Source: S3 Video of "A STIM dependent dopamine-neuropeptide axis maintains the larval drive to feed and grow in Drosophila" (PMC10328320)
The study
The authors compare wild-type Drosophila melanogaster larvae with larvae lacking STIM, a calcium sensor of the endoplasmic reticulum, and ask which neurons need STIM. They measure feeding, growth and survival.

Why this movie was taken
It belongs to a set used to assess feeding by counting mouth hook contractions by eye at different ages. This one shows Canton-S larvae, the wild-type control, at 82-84 h (age after egg laying). According to the methods, 1-3 larvae were placed in a drop of 2% yeast solution in a petri dish and filmed for 30 s on a stereo microscope. It is a single view with two larvae and no fluorescent marker; colours are those of ordinary light imaging. Printed scale bar 2.0 mm. No clock or structure label is printed; the file has 100 frames, and the frame interval is not given, so it is unsure whether they span the full 30 s.

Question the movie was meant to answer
Do the larvae move their mouth hooks at this age, and how often?

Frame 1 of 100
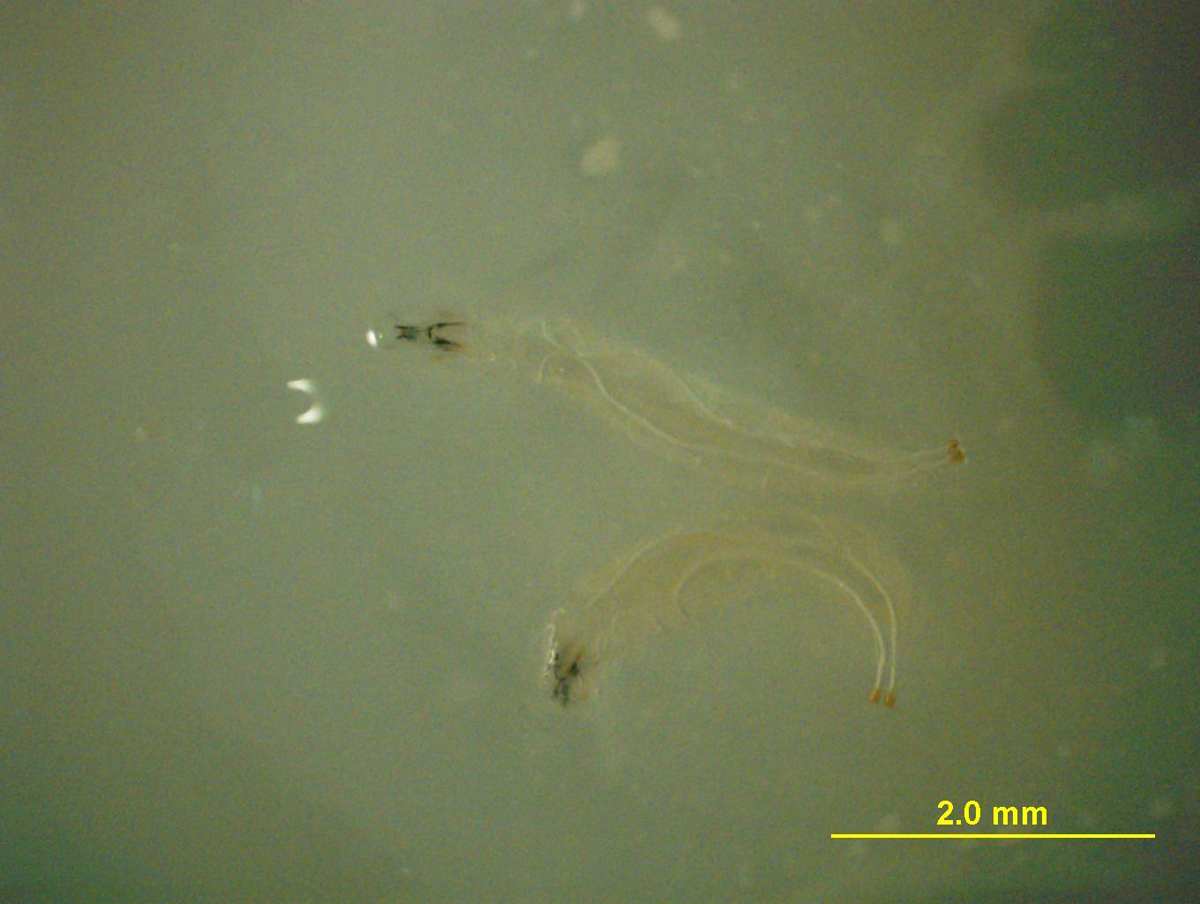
Two wild-type larvae lie in dilute yeast, where feeding depends on a rhythmic motor program. At the front of each, the dark, sclerotised cephalopharyngeal skeleton carries the mouth hooks; muscles attached to it extend and retract the hooks, while pharyngeal muscles pump food inward. From other work, motor neurons in the brain's subesophageal zone drive these cycles, tuned by taste, hunger and neuromodulators. STIM senses falling calcium in the endoplasmic reticulum and opens Orai channels in the plasma membrane, so its loss could weaken neurons that sustain feeding. These control animals, with STIM intact, supply the normal rhythm for comparison.

The orange-brown posterior spiracles and a length of roughly 3.5 mm fit early third instar, a time of heavy feeding and rapid growth. Paired tracheal trunks run forward from the spiracles, bright because their gas scatters light through the translucent body.

One larva is stretched out, its hooks and the paired rear arms of its head skeleton lying in line with the body. The other is bent into an arc, its head skeleton more compact and blurred, probably tilted or retracted. These postures suggest active muscle, but one still frame cannot show whether either larva is feeding.

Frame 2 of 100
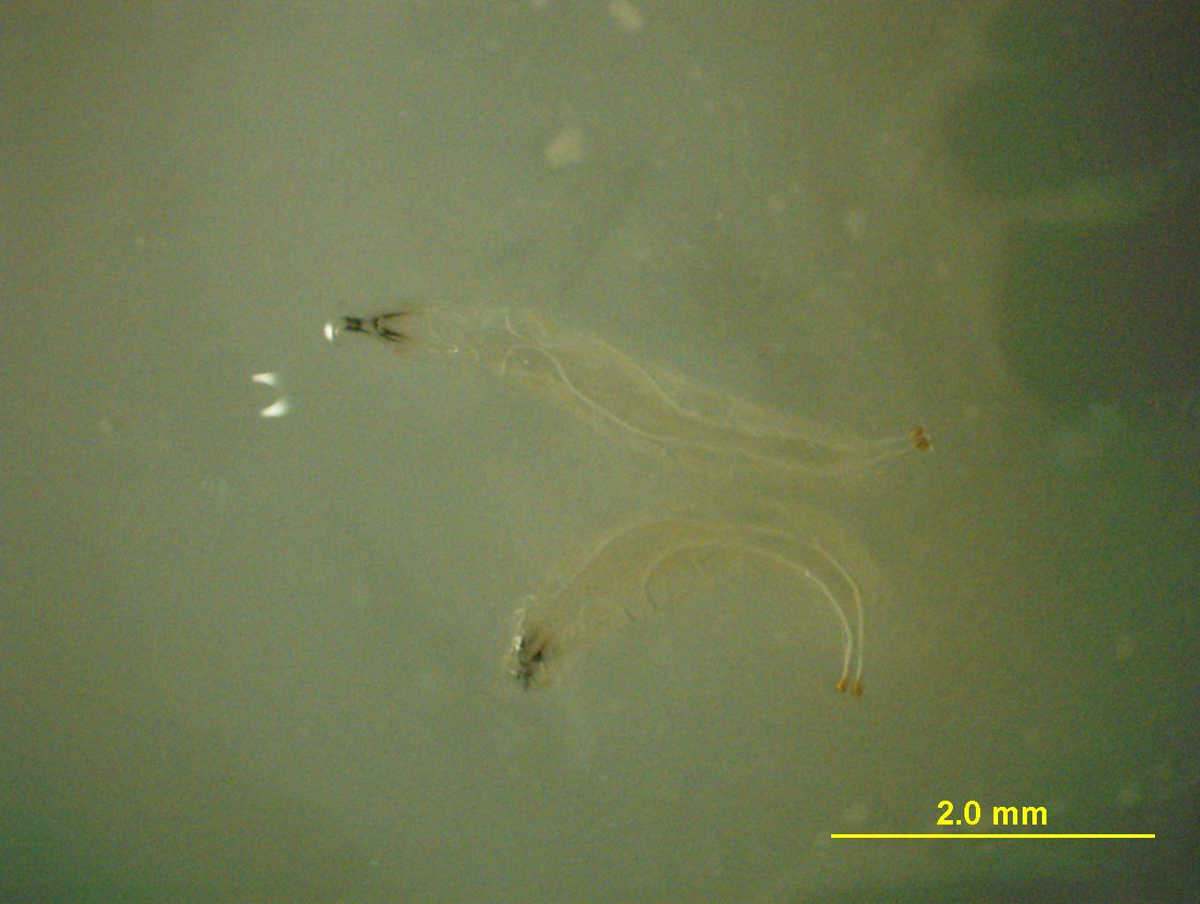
The stretched larva probably pushes its cephalopharyngeal skeleton forward, the protraction half of a mouth-hook cycle. After allowing for a shift of the whole view, which carries the yeast clumps along too, its hooks and rear arms sit about 0.1 mm further forward, closer to the head tip. The spiracles and tracheal trunks keep their place relative to the yeast, so the head is working without the body crawling. Hooks and arms advance together with little change in spacing, which suggests that protractor muscles, running from the head skeleton to the anterior body wall, pull the assembly as a unit. A small lengthening of the head segments could add to this.

The curved larva holds its bend, and its head skeleton changes only slightly, too little to call a stroke.

One advance is not yet a rhythm: a retraction must follow before it counts as a contraction, and yeast intake cannot be seen.

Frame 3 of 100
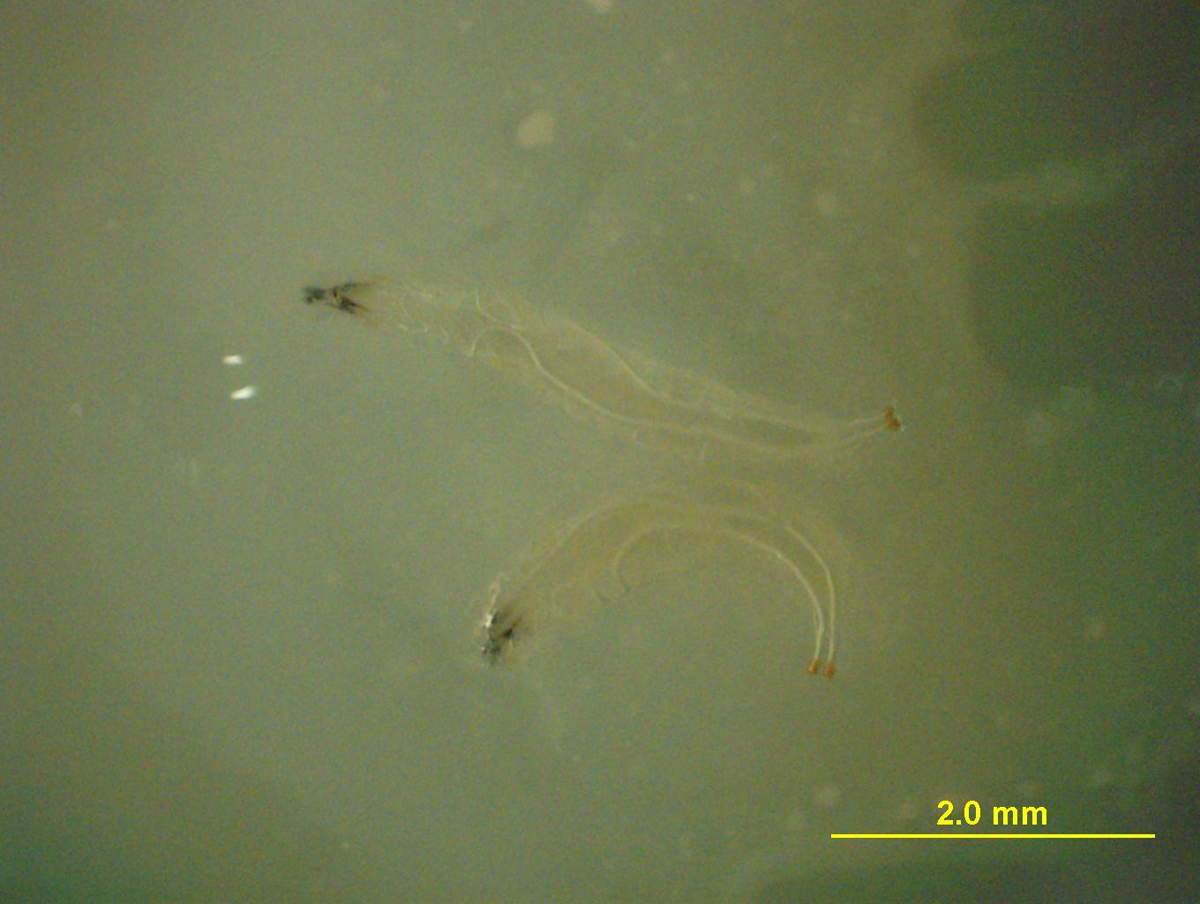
The stretched larva carries its head skeleton a little further forward and swings it sideways, probably because protraction is continuing while the front segments bend. Relative to the yeast clumps, which show the drift of the view, hooks and rear arms move together by somewhat under 0.1 mm forward and a similar amount to the side. The spiracles and most of the tracheal trunks keep their place, so the muscle work is still confined to the head. The hooks look less sharp and the bright glint at the head tip is gone, so the head may also be tilting or dipping into the yeast.

The curved larva's head skeleton and bend barely change.

No retraction has appeared, so no full contraction can be counted. The advance is spread over two frame steps, so it looks like one slow or finely sampled stroke. If the frames span 30 s they are about 0.3 s apart, which would make this stroke slow: in other work, 48 h larvae on yeast make roughly 1.3-2.4 retractions per second [PMC8293711].

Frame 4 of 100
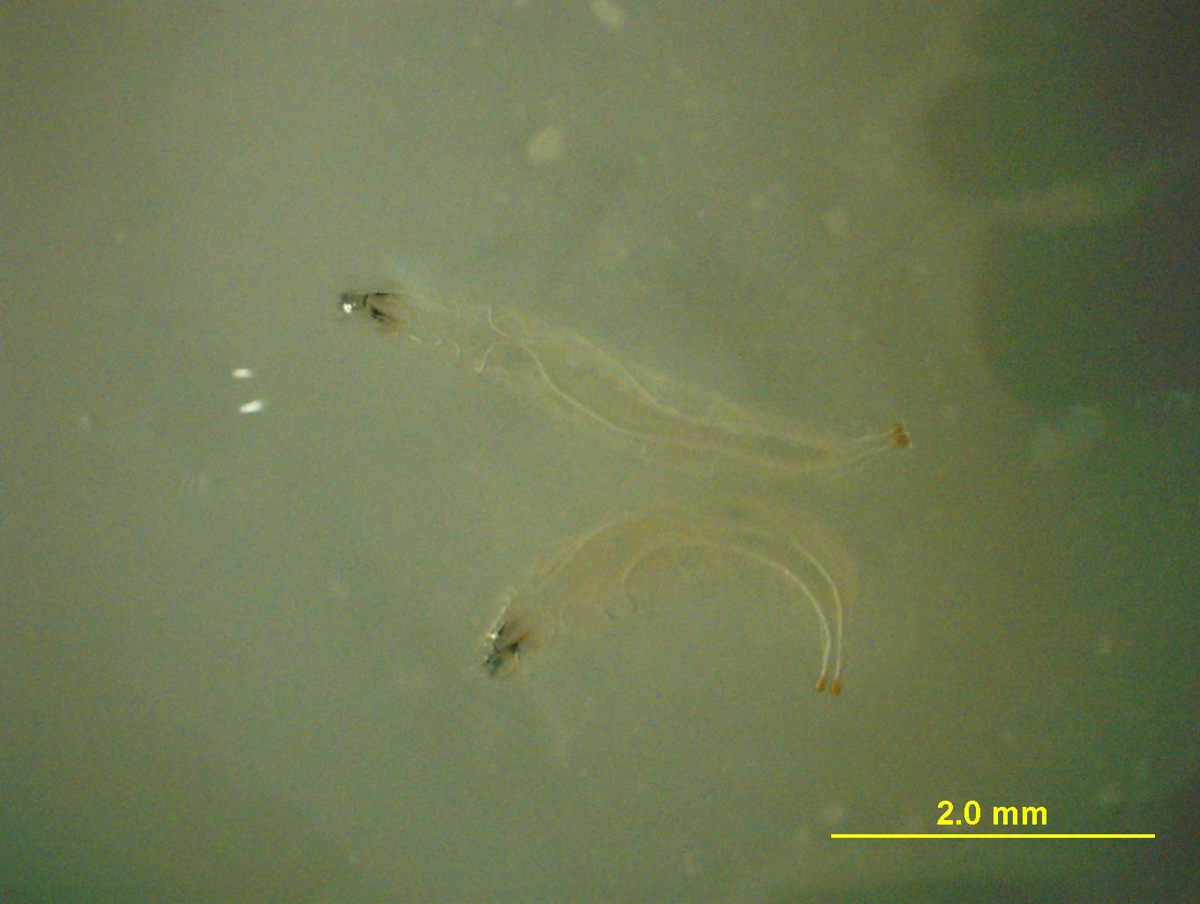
The stretched larva now draws its cephalopharyngeal skeleton back, supplying the retraction missing until now. Relative to the yeast clumps, hooks and rear arms move rearward by roughly 0.15 mm, with a smaller sideways shift, undoing much of the earlier advance. The spiracles and main tracheal trunks stay put, and the fine tracheae just behind the head shift only slightly, so shortening is concentrated in the foremost segments. Retractor muscles are probably pulling the skeleton back as protractors relax, with body-wall muscles perhaps shortening the head segments too. The returning glint on the head tip suggests that it has also tilted or lifted.

The advance and return make one candidate mouth-hook cycle, consistent with feeding, although a simple head withdrawal would look similar and sparse sampling may hide other strokes. Food entry is still not visible.

The curved larva keeps its bend; its head skeleton shifts by only about 0.05 mm, too little to call a stroke.

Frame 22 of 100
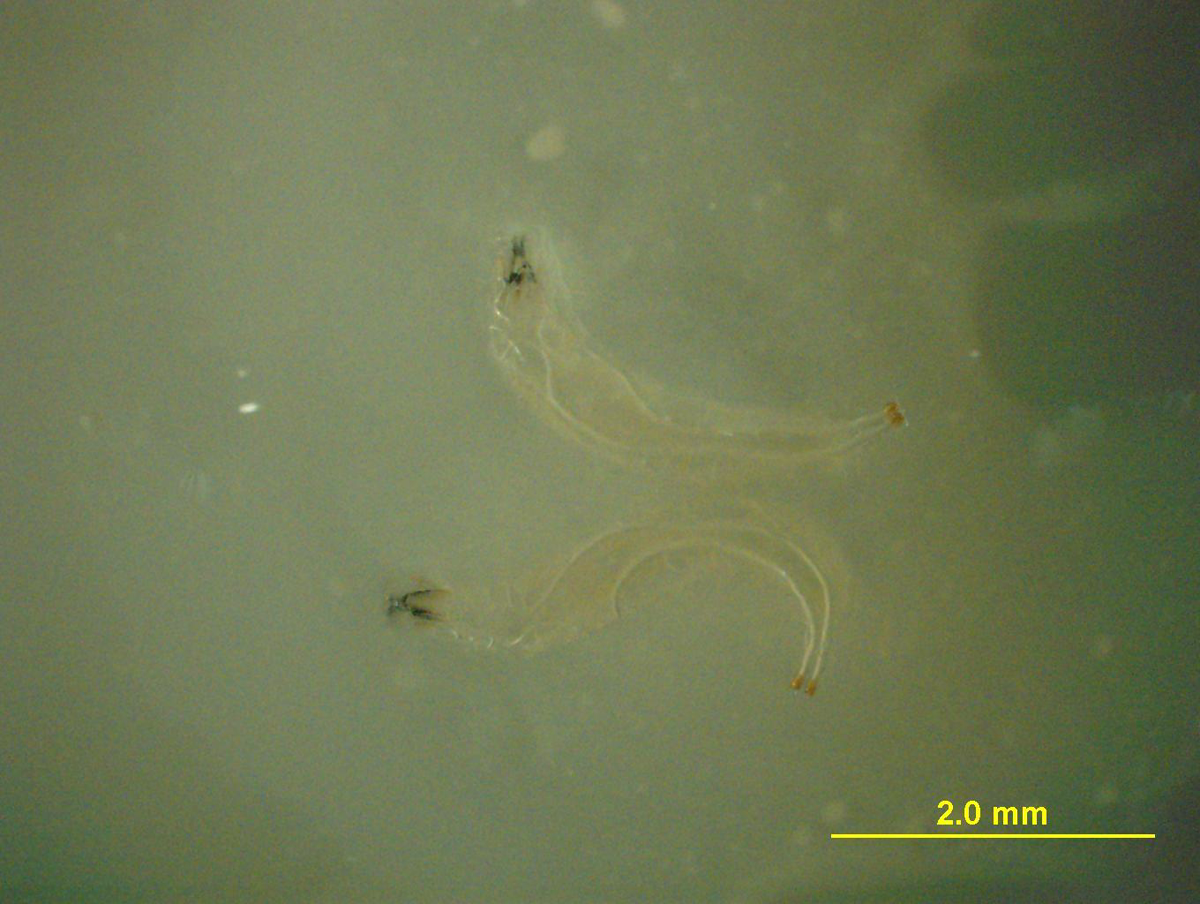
Both larvae settle into repeated mouth-hook strokes while they redirect their heads, their tails nearly in place, so they are probably sweeping a patch of yeast rather than crawling. The straight larva finishes its retraction by frame 5, then drives its head skeleton forward twice more, reaching its furthest points near frames 9 and 14. Its front third meanwhile swings through well over 45 degrees, away from its neighbour. From about frame 15 it makes no further forward stroke: the head draws back by roughly 0.4 mm and the anterior tracheae crowd together, so its front segments are shortening. Stronger body-wall contraction on one side would produce the turn. The spiracles shift by only about 0.1-0.15 mm against the yeast.

The curved larva, almost still until frame 7, begins its own rhythm, with forward strokes of about 0.3 mm peaking near frames 9, 15 and 20. Each retraction is smaller than the advance before it, so the head ratchets outward by about 0.6 mm and the front unfolds into an S while the rear stays bent. Its hooks reach out long and sharp during the advance and look foreshortened in the retraction, so the head skeleton probably tilts within each cycle.

In both animals a stroke lasts about 5-6 frames, and the peaks at 9 and 14-15 nearly coincide. Swallowing is still not visible.

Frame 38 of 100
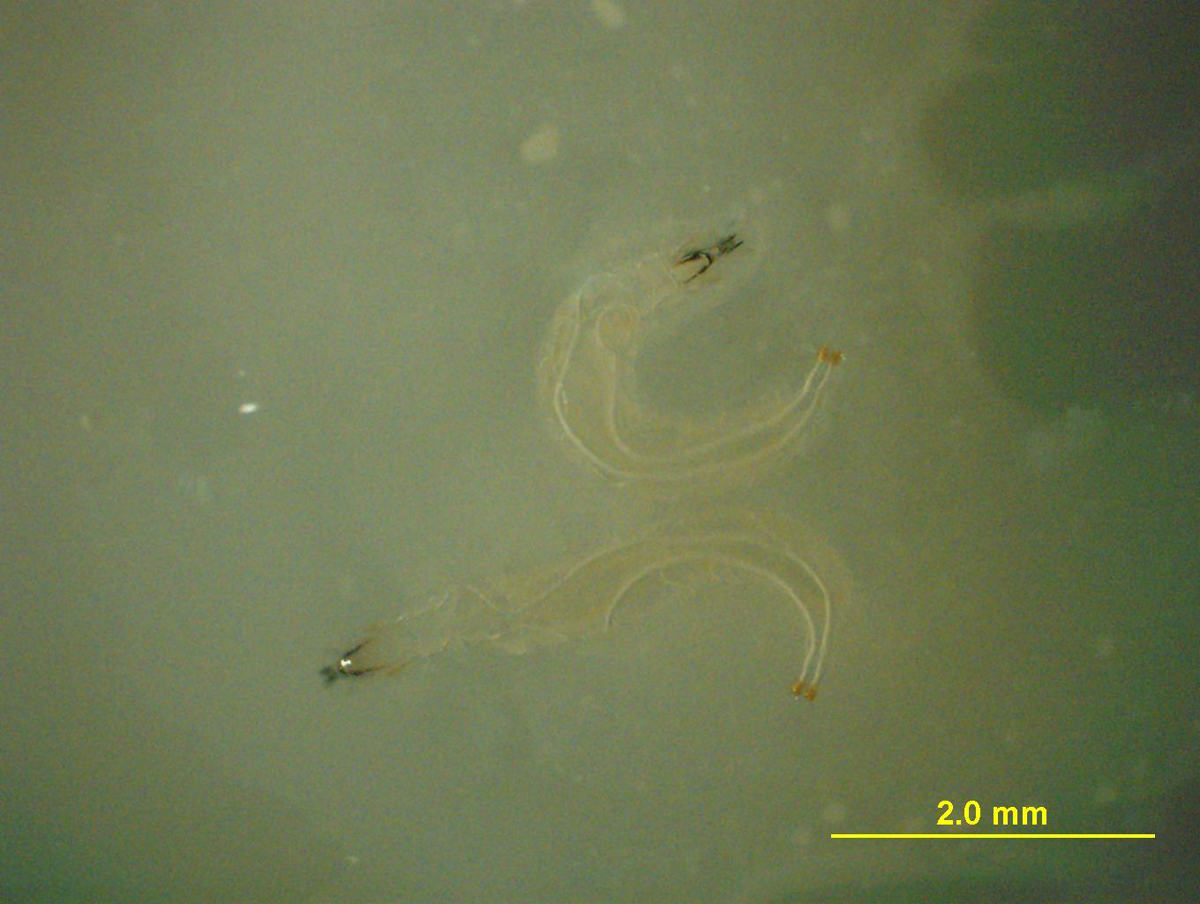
The upper larva throws its shortened head right round toward its own tail, and both larvae then stroke their head skeletons from new positions. The throw comes in frames 23-29, when the head skeleton turns to face the tail and travels about 0.8 mm. The body closes into a deep C, with the spiracles also shifting by about 0.5 mm against the yeast; stronger contraction of muscles on the inner side probably makes the bend. As the head settles, strokes return: a small one near frame 29, a clearer one peaking near 35 with a return of about 0.15 mm, and another advance under way at 38.

Its neighbour never stops. With its tail anchored, it strokes forward by about 0.2-0.4 mm, with peaks near frames 25, 30 and 37. Because the advances exceed the returns, its head ends about 0.6 mm further out and the S unfolds, probably bringing the hooks to new yeast.

The larvae peak almost together near 29-30, but by 37-38 one retracts while the other protracts, so the offset between them drifts, as expected if each brain drives its own rhythm. Cycles take 5-7 frames; without a known frame interval this is not yet a rate, and ingestion remains unseen.

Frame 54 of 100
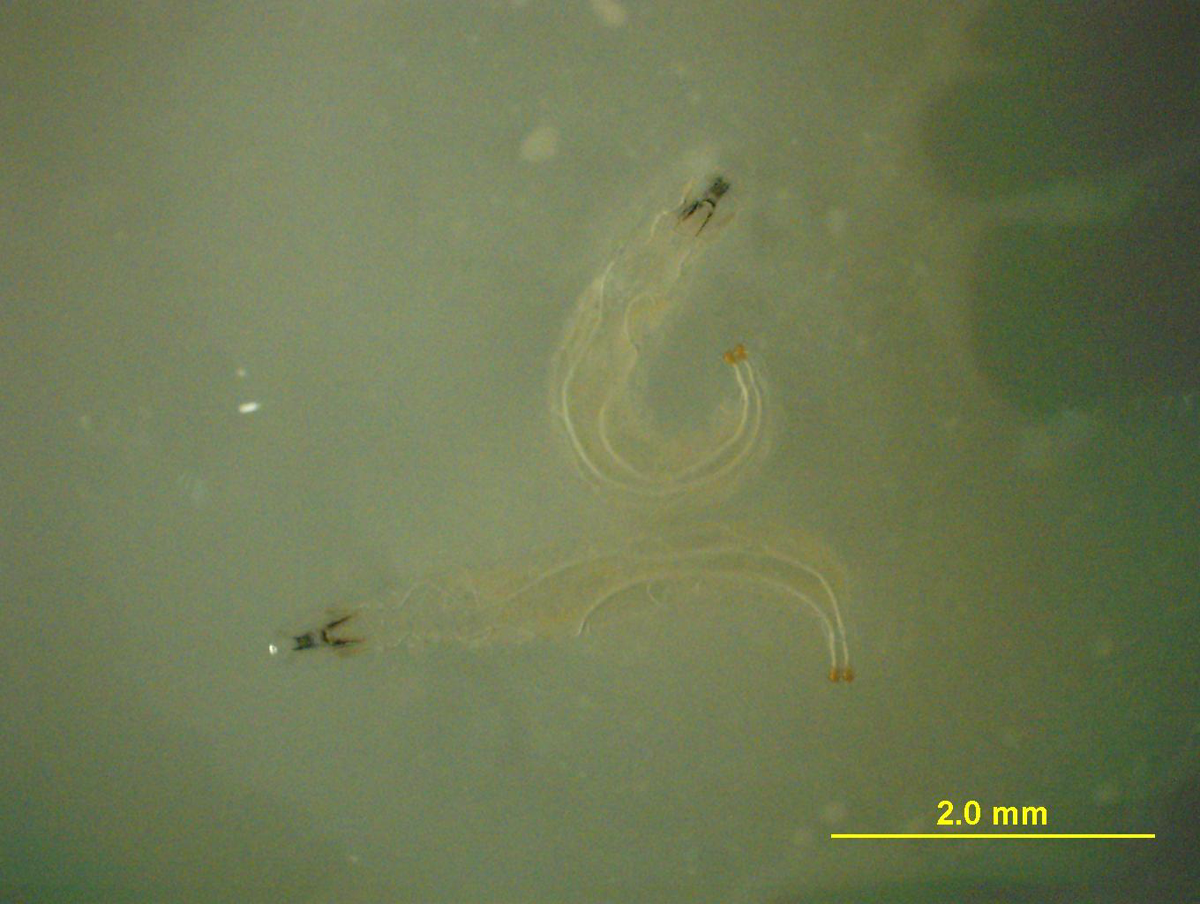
Both larvae keep up a steady series of mouth-hook strokes while changing posture. The upper larva reaches forward near frames 40, 45 and 51, drawing back by roughly 0.2-0.35 mm each time; between frames 46 and 47 the head also snaps back and sideways by almost 0.5 mm, which starts the straightening of its front half. Its tail swings about 0.6 mm inward, turning the open C into a tight hook. Its body length along the curve stays near 3.6 mm, so this is bending, probably by stronger contraction of inner-side muscles in the rear segments, rather than a crawling step.

The lower larva strokes forward near frames 44 and 49 and is advancing again by 54. Around frames 42-46 its tail slips about 0.3 mm outward and then holds, opening the rear arch; the inner-side muscles there have probably relaxed.

At the end of the interval the upper larva pulls its head skeleton back by about 0.3 mm with its spiracles barely moving and the front tracheae bowing, so its head segments shorten along with the stroke. The lower larva advances at that moment. The two were opposite near frame 40 and only one or two frames apart near 45-51, so their phases wander, which supports independent rhythms of similar pace. Swallowing is not visible.

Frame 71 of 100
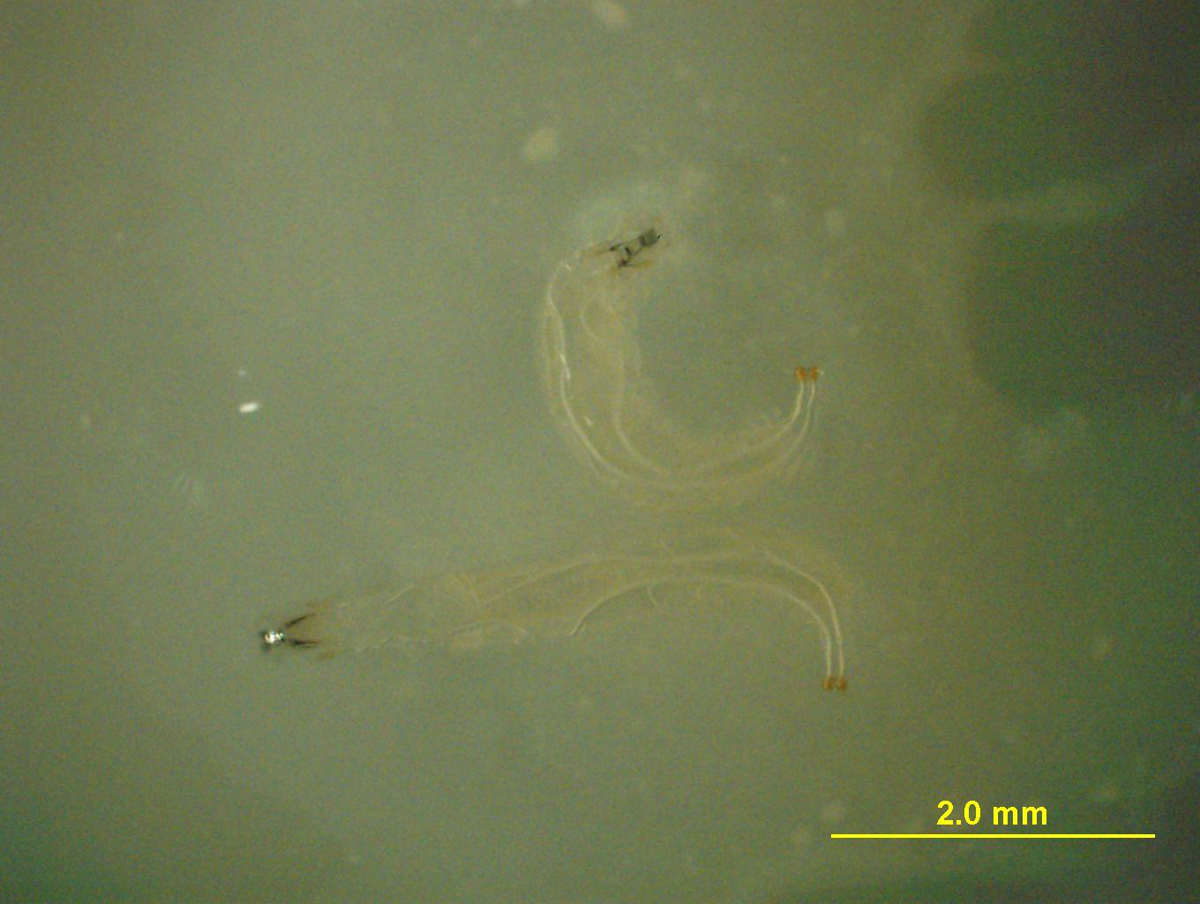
The upper larva stops stroking and withdraws its head, while its neighbour goes on feeding. It first makes two more forward strokes, near frames 57 and 64, which carry its head about 0.3 mm further out. From frame 64 the head skeleton then retreats and turns steadily by about 0.8 mm without protracting again, although a stroke would be due every 5-7 frames. Its length along the curve falls from about 3.6 to roughly 3.3 mm and the front tracheae buckle, so front body-wall muscles are probably shortening the anterior segments. The tail swings about 0.45 mm outward, mostly in the last few frames, widening the hook into a C, as expected if inner-side rear muscles relax.

The lower larva keeps its tail nearly fixed and strokes forward near frames 55, 62 and 69, about seven frames apart, each time drawing back by roughly 0.2-0.3 mm. A glint appears at the head tip in each retraction, including the one starting at 71, so the head probably tilts as the hooks return.

The larvae share the same yeast drop, so the pause belongs to the upper animal's own state. In other work, neurons releasing the peptide hugin suppress food intake and promote locomotion [PMC4068981]; whether they act here is a guess.

